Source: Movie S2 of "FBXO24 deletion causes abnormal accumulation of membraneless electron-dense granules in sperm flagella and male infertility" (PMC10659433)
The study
The authors delete most of the coding region of Fbxo24 in mice with CRISPR/Cas9 and examine sperm formation, sperm structure and movement, and male fertility. F-box proteins are the substrate-recognising part of SCF ubiquitin ligases.

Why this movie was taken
It is part of the sperm motility analysis. Spermatozoa from the cauda epididymis of Fbxo24 knockout males were recorded after 120 min of incubation in TYH (capacitating) medium. Movie S1 is the matching recording from heterozygous control males. Motility was measured by computer-assisted sperm analysis (CEROS II). Single panel, one field, sperm bright on a dark background. The paper describes no fluorescent marker for this movie; the small reddish tints on some cells are not explained. There is no printed clock or scale bar, and frame interval and pixel size are not given.

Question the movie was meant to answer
How do spermatozoa from Fbxo24 knockout males move after 120 min in capacitating medium?

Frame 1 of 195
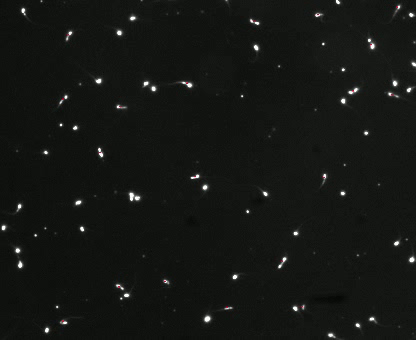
These are mouse spermatozoa from the cauda epididymis of Fbxo24 knockout males, each built from a compact head carrying the DNA and a flagellum. In the flagellum's midpiece, mitochondria wrap the axoneme; the longer principal piece follows, where glycolysis supplies much of the ATP. Dynein motors slide the axoneme's microtubule doublets to make bends. In normal mouse sperm, capacitating medium supplies bicarbonate, calcium and albumin, which raise cAMP and drive protein phosphorylation. Many cells then swim progressively, and some switch to deep, asymmetric hyperactivated beating. FBXO24 probably helps SCF ligases mark proteins for removal while sperm form, so the recording asks whether flagella assembled without it can still propel the cell after 120 min.

The sperm are mostly dispersed, so each can be judged largely on its own. Heads scatter light strongly, while tails are thin, faint or out of focus. Several cells carry a second bright body or short rod behind the head. Most swimming sperm in the heterozygous recording show one too, probably the far end of the midpiece, so its presence alone is no defect. The small tints on the cells also appear in the heterozygous recording, usually between head and second body; they are probably analysis marks, not a molecular signal. One frame cannot separate beating cells from immotile ones.

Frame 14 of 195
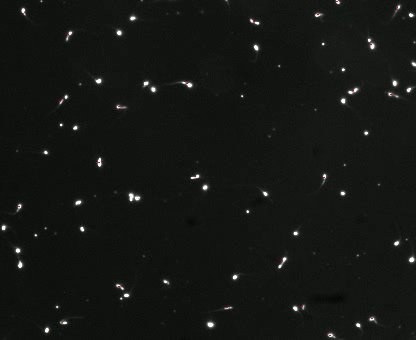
Most of these knockout sperm fail to propel themselves over this interval: nearly all heads hold position while one cell turns vigorously. Its head and second bright body swing together from roughly lengthwise to crosswise and back. A beating flagellum must turn the head this way: as dynein bends the tail to one side, the head swings to the other. Swings this wide are also common in the heterozygous recording, so they need no deformed neck. Neighbours and small debris stay put, so bulk flow cannot explain the movement. The cell advances only about its own visible length, so its bends yield little progress.

A second, rounded cell also moves, about two thirds as far. It steps quickly to one side and then holds that line while advancing. Such a sidestep beside still debris fits a weakly beating sperm better than passive drift, probably with its body seen more end-on.

Stationary heads do not prove that their flagella are still, since many tails are too faint to follow.

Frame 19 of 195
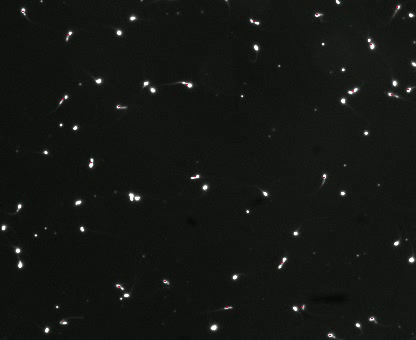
The active sperm passes through the near-lengthwise part of its beat and is carried sideways. Its body tilts one way, then the other, by only about 20 degrees each way, while the cell shifts across its own axis by roughly three quarters of its visible length. A flagellum pushes the head sideways during each bend, and only the average over whole cycles points forward, so a sideways step within part of one beat does not by itself show misdirected thrust.

The compact outline opens into two lobes joined by a narrow waist. The cell may be rolling and presenting a different face, or the midpiece may be flexing. The lobes travel together, as head and midpiece would.

The rounded cell makes a sidestep of its own in roughly the opposite direction, covering more than half the active cell's distance in these five frames. Two cells stepping opposite ways argues against a shared drift. Almost all other heads remain in place, so progressive motility is still scarce in this knockout field.

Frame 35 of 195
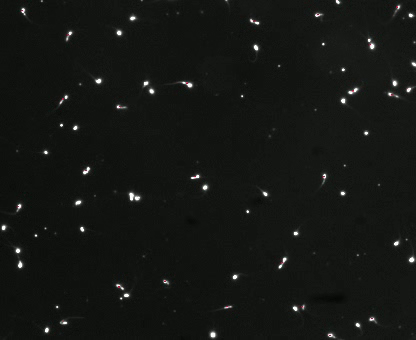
The active sperm beats through more than one full bend cycle. Its body swings nearly crosswise within two frames, eases back, snaps past lengthwise to tilt the other way, lingers there, then swings crosswise again. The two outward swings come about twelve file frames apart, so bends to the two sides alternate in an orderly way, as expected if dyneins on opposing sides of the axoneme take turns. The larger lobe stays on the same side throughout, so this is rocking rather than full turns.

The cell hardly advances during the wide swing and return, then travels with its larger lobe leading, for a net gain just under one visible length. The larger lobe is therefore probably the head. Whether the deep swings are hyperactivated cannot be told, because the tail is barely visible.

The rounded cell advances about two thirds of a length and zigzags as it goes, edging to one side and then hooking back. That again looks like beating. Almost all other heads stay in place, so progressive motility remains scarce.

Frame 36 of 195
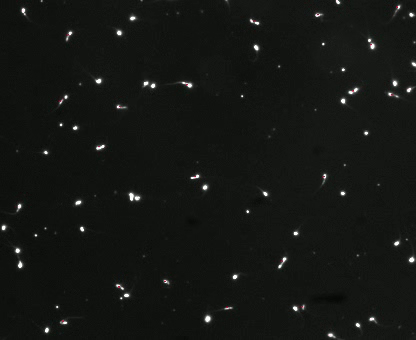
The active sperm has not swum suddenly here; the recording has most likely been set back to an earlier moment. Its body jumps about two and a half visible lengths against its preceding travel and ends just behind the place where it was first seen. The rounded cell and the mobile member of a close pair jump back against their own travel in the same frame, while anchored heads stay fixed. Dynein cannot reverse three separate cells at once, and no current could do so past debris that stays still. This is therefore no burst of swimming or hyperactivation.

Because the jump is a reset, its direction says nothing about which end leads, so the larger lobe remains the likely head. The two lobes stay joined in the new pose, as head and midpiece of one cell would.

Most heads hold position across the break, but if earlier images are being shown again this is not added evidence of immotility.

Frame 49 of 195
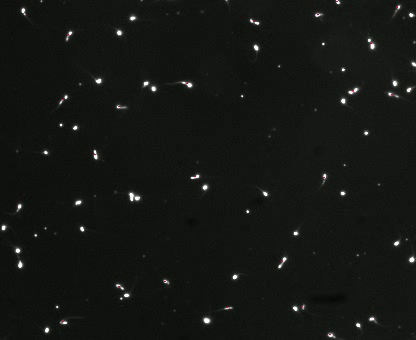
The active sperm holds its body nearly crosswise for about three frames, then swings through roughly a right angle in about five and settles near lengthwise. This is one half of a bend cycle, so the missing return does not show that one bend dominates. The hold and the quick release suggest that a bend builds along the flagellum before the head whips round, although the tail is too faint to confirm it.

The cell zigzags, first to one side and then further to the other, for a net gain just under one visible length. Sideways steps that alternate with the bends are what a beating flagellum gives, and the remainder is progress.

The rounded cell barely moves here, so no general drift explains the active cell's advance. One member of the close pair separates slightly from its neighbour without obvious turning, suggesting that the two are not firmly stuck together. The last few poses match the opening of the movie, so part of the earlier stretch is probably replaying. Almost all other heads stay put.

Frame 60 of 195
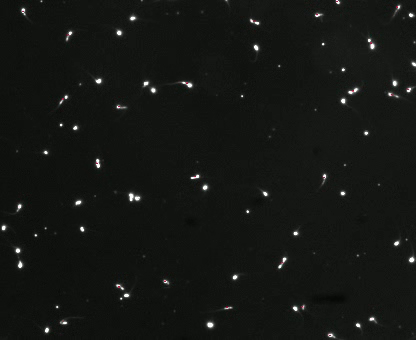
The active sperm's flagellum bends the other way: the body swings nearly crosswise within two frames, creeps partway back over about five, then snaps to almost its starting heading. Together with the previous half-cycle this completes a bend to each side, so the beat is two-way. The tail shows briefly as a faint line leaving the smaller lobe, which supports the larger lobe as the head and the smaller as part of the midpiece.

The cell gains just under one visible length. The lobes end nearly equal in size, as if the cell has rolled or its midpiece has flexed.

The rounded cell sidesteps by nearly half of the active cell's length and then edges back while advancing, so it is probably beating too. Faint tails on the fixed heads show no change that stands clearly above image noise, so whether their dyneins work cannot be told.

These poses match frames 4 to 15, so this is the same stretch replayed rather than a new beat.

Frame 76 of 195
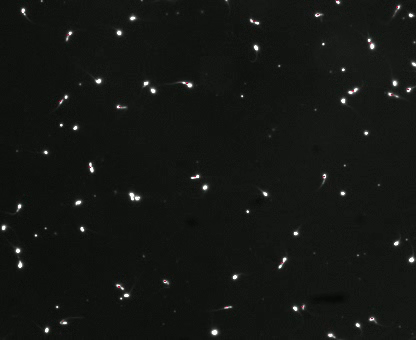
The active sperm stays near lengthwise for several frames, turns crosswise within about two, eases back over the next three, then snaps past lengthwise and settles slightly tilted the other way. The outward swing is fast, as in the previous cycle, and follows it by about fifteen frames, so the beat keeps a steady form. Such regular two-way bending needs an axoneme whose opposing dyneins still alternate, and usable ATP. The larger lobe swings out and back with it, so this is a reversal, not a full turn.

The cell moves to one side, partly backtracks, and gains about three quarters of a visible length. The rounded cell sidesteps again and then edges back, advancing about as far. Both cells zigzag, each in its own time and direction, which argues that each is beating and against a shared drift.

Most other heads stay fixed, and their faint tails show no rhythmic bending above the noise. The sequence repeats frames 15 to 31, so it adds no independent cycle.

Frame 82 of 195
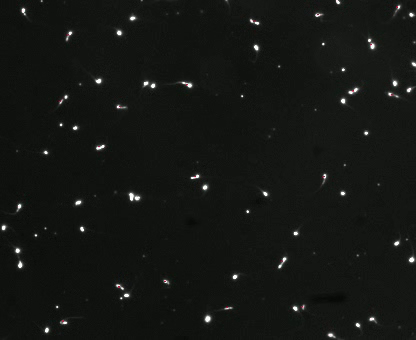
The active sperm starts its next bend on schedule: the body goes from nearly lengthwise to strongly crosswise in about two frames, then eases partway back. Fast outward swings recur every twelve to fifteen frames with the same quick onset, so this is a regular flagellar rhythm. The swing gains about half a visible length.

In the last step the cell jumps about two and a half lengths back along its course, while the rounded cell and one of the close pair jump back along theirs. Dynein cannot explain three simultaneous reversals, so this is another reset. It comes 46 frames after the first and returns each cell to the same place, so a short clip is replaying. Heads that are still on every showing are the same observation repeated, not added evidence of poor motility.

Most other heads remain fixed, so progressive swimming is still scarce.

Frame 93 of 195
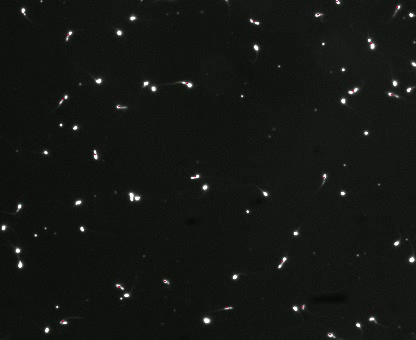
The active sperm turns its body through nearly a right angle in two quick steps, then holds the new heading with only slight tilts. It is displaced first to one side and then further to the other, so it zigzags, with a net gain just under one visible length toward its larger lobe. This is the recovery half of a bend cycle: the head yaws one way as the tail bends the other, and only part of the stroke becomes forward movement. Yaw this wide also occurs in heterozygous sperm that advance well, so it does not by itself point to a deformed midpiece; hyperactivation remains possible.

This sequence matches the one after the first break image for image: the same turn, the rounded cell nearly still, and one member of the close pair easing away from its neighbour. The clip is being replayed, so the turn is not independent evidence.

Almost all other heads stay in place, so these knockout sperm still show little progressive motility.

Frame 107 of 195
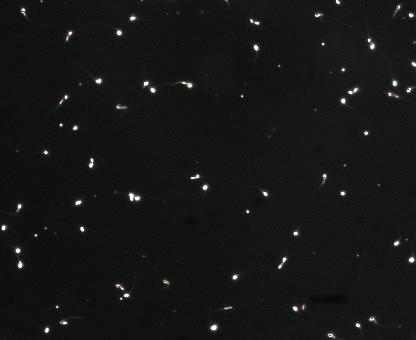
The active sperm drives another swing that it almost fully undoes. Its body turns from nearly lengthwise to crosswise in about two frames, creeps partway back, snaps close to its old heading, then only tilts slightly. The larger lobe returns to the same end, so this is a reversal, with flagellar bends to both sides. The cell shifts from side to side and gains just under one visible length.

The same sequence appeared about 44 frames earlier, and the rounded cell's sidestep, return and second sidestep recur too, so this is the replayed clip, not a second matching beat.

The anchored cells show faint tails, but none bends rhythmically above the image noise, so they may be immotile or beating too weakly to see. In an independent Fbxo24 knockout, many sperm had incomplete axonemes, gaps in the mitochondrial sheath and a shortened midpiece (PMC10932545). Faults like these could leave most flagella unable to beat, but this movie cannot show them.

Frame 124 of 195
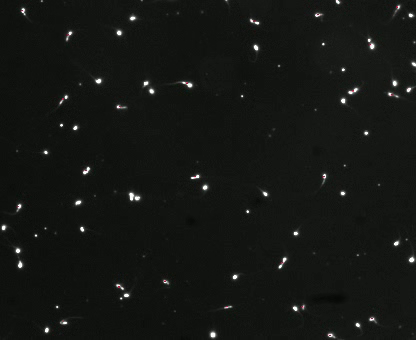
The active sperm bends its flagellum to both sides through more than one cycle. The body turns crosswise, comes back past lengthwise to tilt the other way, lingers there, then swings crosswise again and eases partly back. It gains just under one visible length, mostly in the later swing and toward its larger lobe, again favouring that lobe as the head.

The rounded cell travels almost as far, zigzagging about its own course. Its line of travel differs from the active cell's and debris nearby is still, so each cell is probably propelled by its own flagellum rather than carried by drift.

The poses match those before the second break image for image, apart from a few images dropped or held, so this is replay. Most other heads stay fixed, and their tails show no clear beat. In this field, therefore, the loss of progress comes mainly from sperm that do not visibly move at all.

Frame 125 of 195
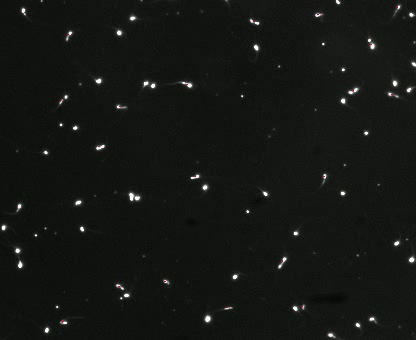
The active sperm has not made a sudden swim here; the clip has restarted. Its two-lobed body jumps about two and a half visible lengths against its recent travel and turns partway. The rounded cell and the mobile member of the close pair also jump back, while anchored sperm stay put. The same three cells jumped at both earlier breaks, and dynein could not reset them together. This pass lasted 43 frames rather than 46, because a few images are dropped or held on each showing.

Read forward, one pass shows that the active cell nets about two and a half visible lengths. That travel lies within a few degrees of the larger lobe's average heading, so the sideways swings largely cancel and the beat drives the cell head first. The rounded cell covers about 60 percent of that distance along a line nearly 50 degrees away, with sidesteps of its own. Two different courses beside still debris argue against one drift carrying both.

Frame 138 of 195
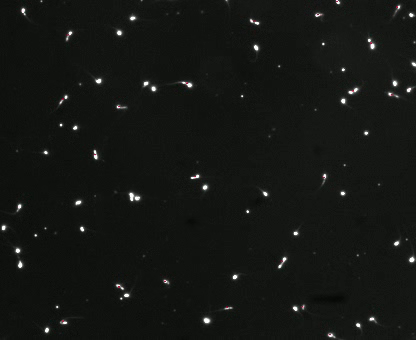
The active sperm turns its body in bursts: it swings through nearly a right angle in two quick steps separated by a brief pause, then tilts only a little further. At this scale viscosity stops a cell almost as soon as its thrust ends, so the pause marks a moment when the beat gives little net torque. The whole turn takes about a third of one beat cycle, so both steps probably belong to a single bend passing along the flagellum.

The body shifts to one side, then further to the other, gaining just under one visible length, broadly toward its larger lobe. A head that yaws as the tail bends would do this without any fold in the midpiece, and hyperactivation remains possible.

The rounded cell barely moves and one member of the close pair eases away from its neighbour, as after the earlier breaks. This is the same stretch replayed, so it adds no independent beat cycle. Nearly all other heads remain in place.

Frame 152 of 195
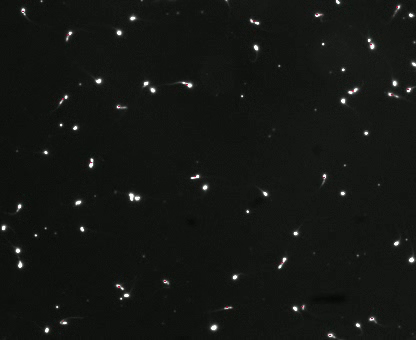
The active sperm swings its body out and back, and the reversal itself can propel it very little. At this scale viscosity dominates, so a motion retraced through the same shapes gives no net travel, whatever its speed; normal flagella escape this by sending bends from base to tip. The two-lobed body goes from nearly lengthwise to crosswise in about two frames, creeps partway back, returns within about two more, then tilts only slightly. It still gains just under one visible length, so a travelling wave probably survives in the flagellum.

The rounded cell ends about as far from its start, but nearly half of that is sidestep rather than progress, and its course differs from the active cell's by more than 60 degrees. It too is probably beating. This order of swings is the replayed clip.

Nearly all other heads remain fixed, and their faint tails keep the same curves within the noise. The knockout population is therefore divided between a couple of beating cells and many that show no detectable beat.

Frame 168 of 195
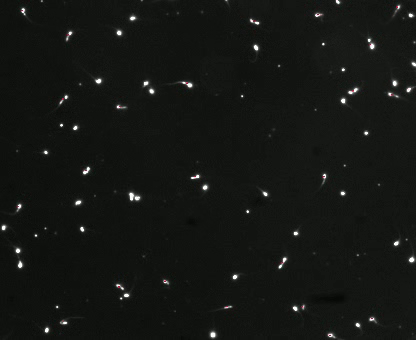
The active sperm still switches its bend direction, so the dyneins on opposing sides of its axoneme probably still take turns, and it must still have usable ATP after 120 min. Its two-lobed body swings from lengthwise to nearly crosswise within three frames, returns past lengthwise within about five, lingers tilted the other way, then swings back to a diagonal. Turning to both sides argues for a two-way beat, though elastic recoil could supply part of the return.

The cell hardly advances while rocking back, then moves with its larger lobe leading, for a net gain just under one visible length. Heterozygous sperm swing through similar angles but typically cover about twice the ground over a clip of the same number of images, so this cell's shortfall lies in progress, not in the size of its swings.

The rounded cell travels nearly as far, with a sidestep and return of its own. The order matches the preceding pass, so this is not an independent cycle. Nearly all other heads remain fixed.

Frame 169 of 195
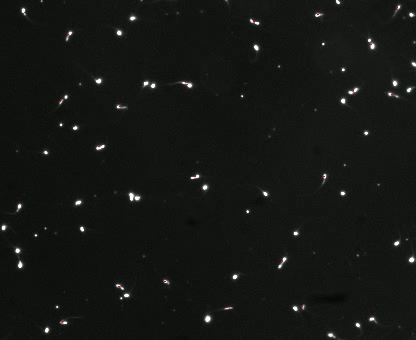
The active sperm has not suddenly swum; the clip has restarted again. Its two-lobed body jumps about two and a half visible lengths backward along its recent course, the rounded cell and the mobile member of the close pair reset with it, and anchored sperm stay put.

Comparing the two ends of the pass shows what the beat achieved. The active cell's heading differs by only about 30 degrees, with the larger lobe at the same end, so the swings nearly cancel. A persistently one-sided bend would probably have made it circle, which favours bends to both sides. In one pass it completes about three such swings, evenly spaced.

The three mobile cells travel different distances in different directions, and the rounded one sidesteps as it goes, so separate propulsion explains them better than one drift. The active cell's net travel is about a third of its whole zigzag path. In the heterozygous recording most sperm keep about half, so this knockout cell propels itself, only less efficiently.

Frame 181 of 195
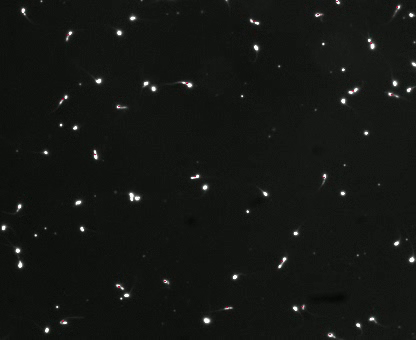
The active sperm turns its two-lobed body through nearly a right angle over roughly eight frames, holding at first, then turning in two bursts before it largely keeps the new heading. A freely swimming cell cannot twist itself against nothing: as dynein bends the long flagellum one way, the head must swing the other. Holding the heading afterwards means either that the whole cell has reoriented or that the midpiece stays bent for a while. The faint tail leaves this open, and hyperactivation remains possible.

The cell zigzags sideways and nets just under one visible length, broadly toward its larger lobe. The rounded cell shifts only slightly, one member of the close pair eases away, and nearly all other heads stay fixed. This is the opening of the clip replayed, so it repeats the same half of a bend cycle and adds no independent evidence.

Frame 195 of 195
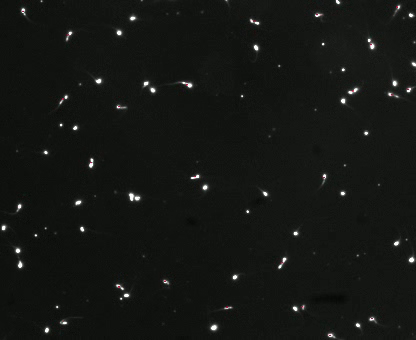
The active sperm swings out and back once more, so its flagellum probably still bends to both sides. The two-lobed body goes from lengthwise to crosswise within two frames and eases back to a diagonal. It then snaps nearly to its old heading within about two more and ends tilted slightly the other way.

It slips sideways to its axis while crosswise, barely moves during the snap and moves sideways again afterwards. These zigzags average out to just under one visible length along the body's mean heading, head first. The rounded cell travels about as far, with two sidesteps of its own. This is the replayed clip and gives no new beat.

Effectively, the movie is one short sample with one vigorous cell, one weaker zigzagging cell and mostly fixed heads without a detectable beat. In the heterozygous recording about nine in ten sperm swim, so poor motility after 120 min goes with FBXO24 loss in these two fields. Sticking, structural defects and energy shortage remain unseparated.

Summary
Mouse sperm swim when dyneins, fuelled by ATP, slide axonemal doublets and send bends along the flagellum. Capacitating medium normally strengthens this beat. Here, most Fbxo24 knockout heads stay in place throughout. One sperm repeatedly swings close to crosswise and back (frames 36–80) in a regular cycle of about 14 recorded images, and advances with its larger lobe, probably the head, leading. Its tail is glimpsed only faintly behind the smaller lobe (frames 55–56). A rounded cell advances more slowly with repeated sidesteps (frames 49–54, 61–64, 74–76), so it is probably beating too. One member of a close pair shifts slightly away from its neighbour, cause unknown. No anchored cell bends its tail clearly above the image noise.

Simultaneous jumps at frames 36, 82, 125 and 169 are restarts: the file shows one clip of 45 distinct images, with a few dropped or held on each pass, and frames 1–35 are its later part. In one pass the active cell nets about two and a half visible lengths. Without a clock, speed and beat frequency are unknown.

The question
After 120 min, the knockout sperm in this field show little progressive motility: of about 45 sperm-sized objects, only the active and rounded cells clearly swim. In the heterozygous recording, also a replayed clip of 45 distinct images, 31 of 34 tracked sperm move. The defect is therefore mainly that few knockout sperm swim at all. The active cell swings its body about as widely as the heterozygous sperm, but nets about half their typical distance and keeps less of its zigzag path as progress (0.36 against a median of 0.56). Some axonemes therefore still work. Hyperactivation cannot be judged because flagella are mostly unresolved. One short field per genotype cannot give a population motile fraction or separate sticking from structural defects or energy shortage.

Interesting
1. Many knockout sperm carry a second bright body behind the head (frames 1, 152). Most heterozygous sperm do too, so it is probably the far end of the midpiece. It lies closer to the head in the knockout (about 0.7 of the heterozygous spacing in cells showing both bodies). This would fit the shorter midpiece measured in an independent Fbxo24 knockout, 14.8 against 21.7 µm (PMC10932545). Confidence is low, because bent or tilted cells also look short. High-magnification imaging with a mitochondrial dye would test it.

2. The moving cells sit among neighbours that show no detectable beat. The flagellar defect may vary between cells, with some axonemes assembled well enough to work; the independent knockout had incomplete axonemes in many sperm (PMC10932545). Confidence is low, because faint tails could hide small bends. High-speed imaging on non-stick glass, then giving ATP to demembranated sperm, would separate a dead axoneme from sticking or energy shortage.

3. The active sperm keeps a regular two-way beat yet covers about half the usual ground. Its flagellum may send shallower or incomplete bends toward the tip. Confidence is low: this is one cell in one replayed clip. Tracing the whole flagellar waveform in both genotypes would test it.

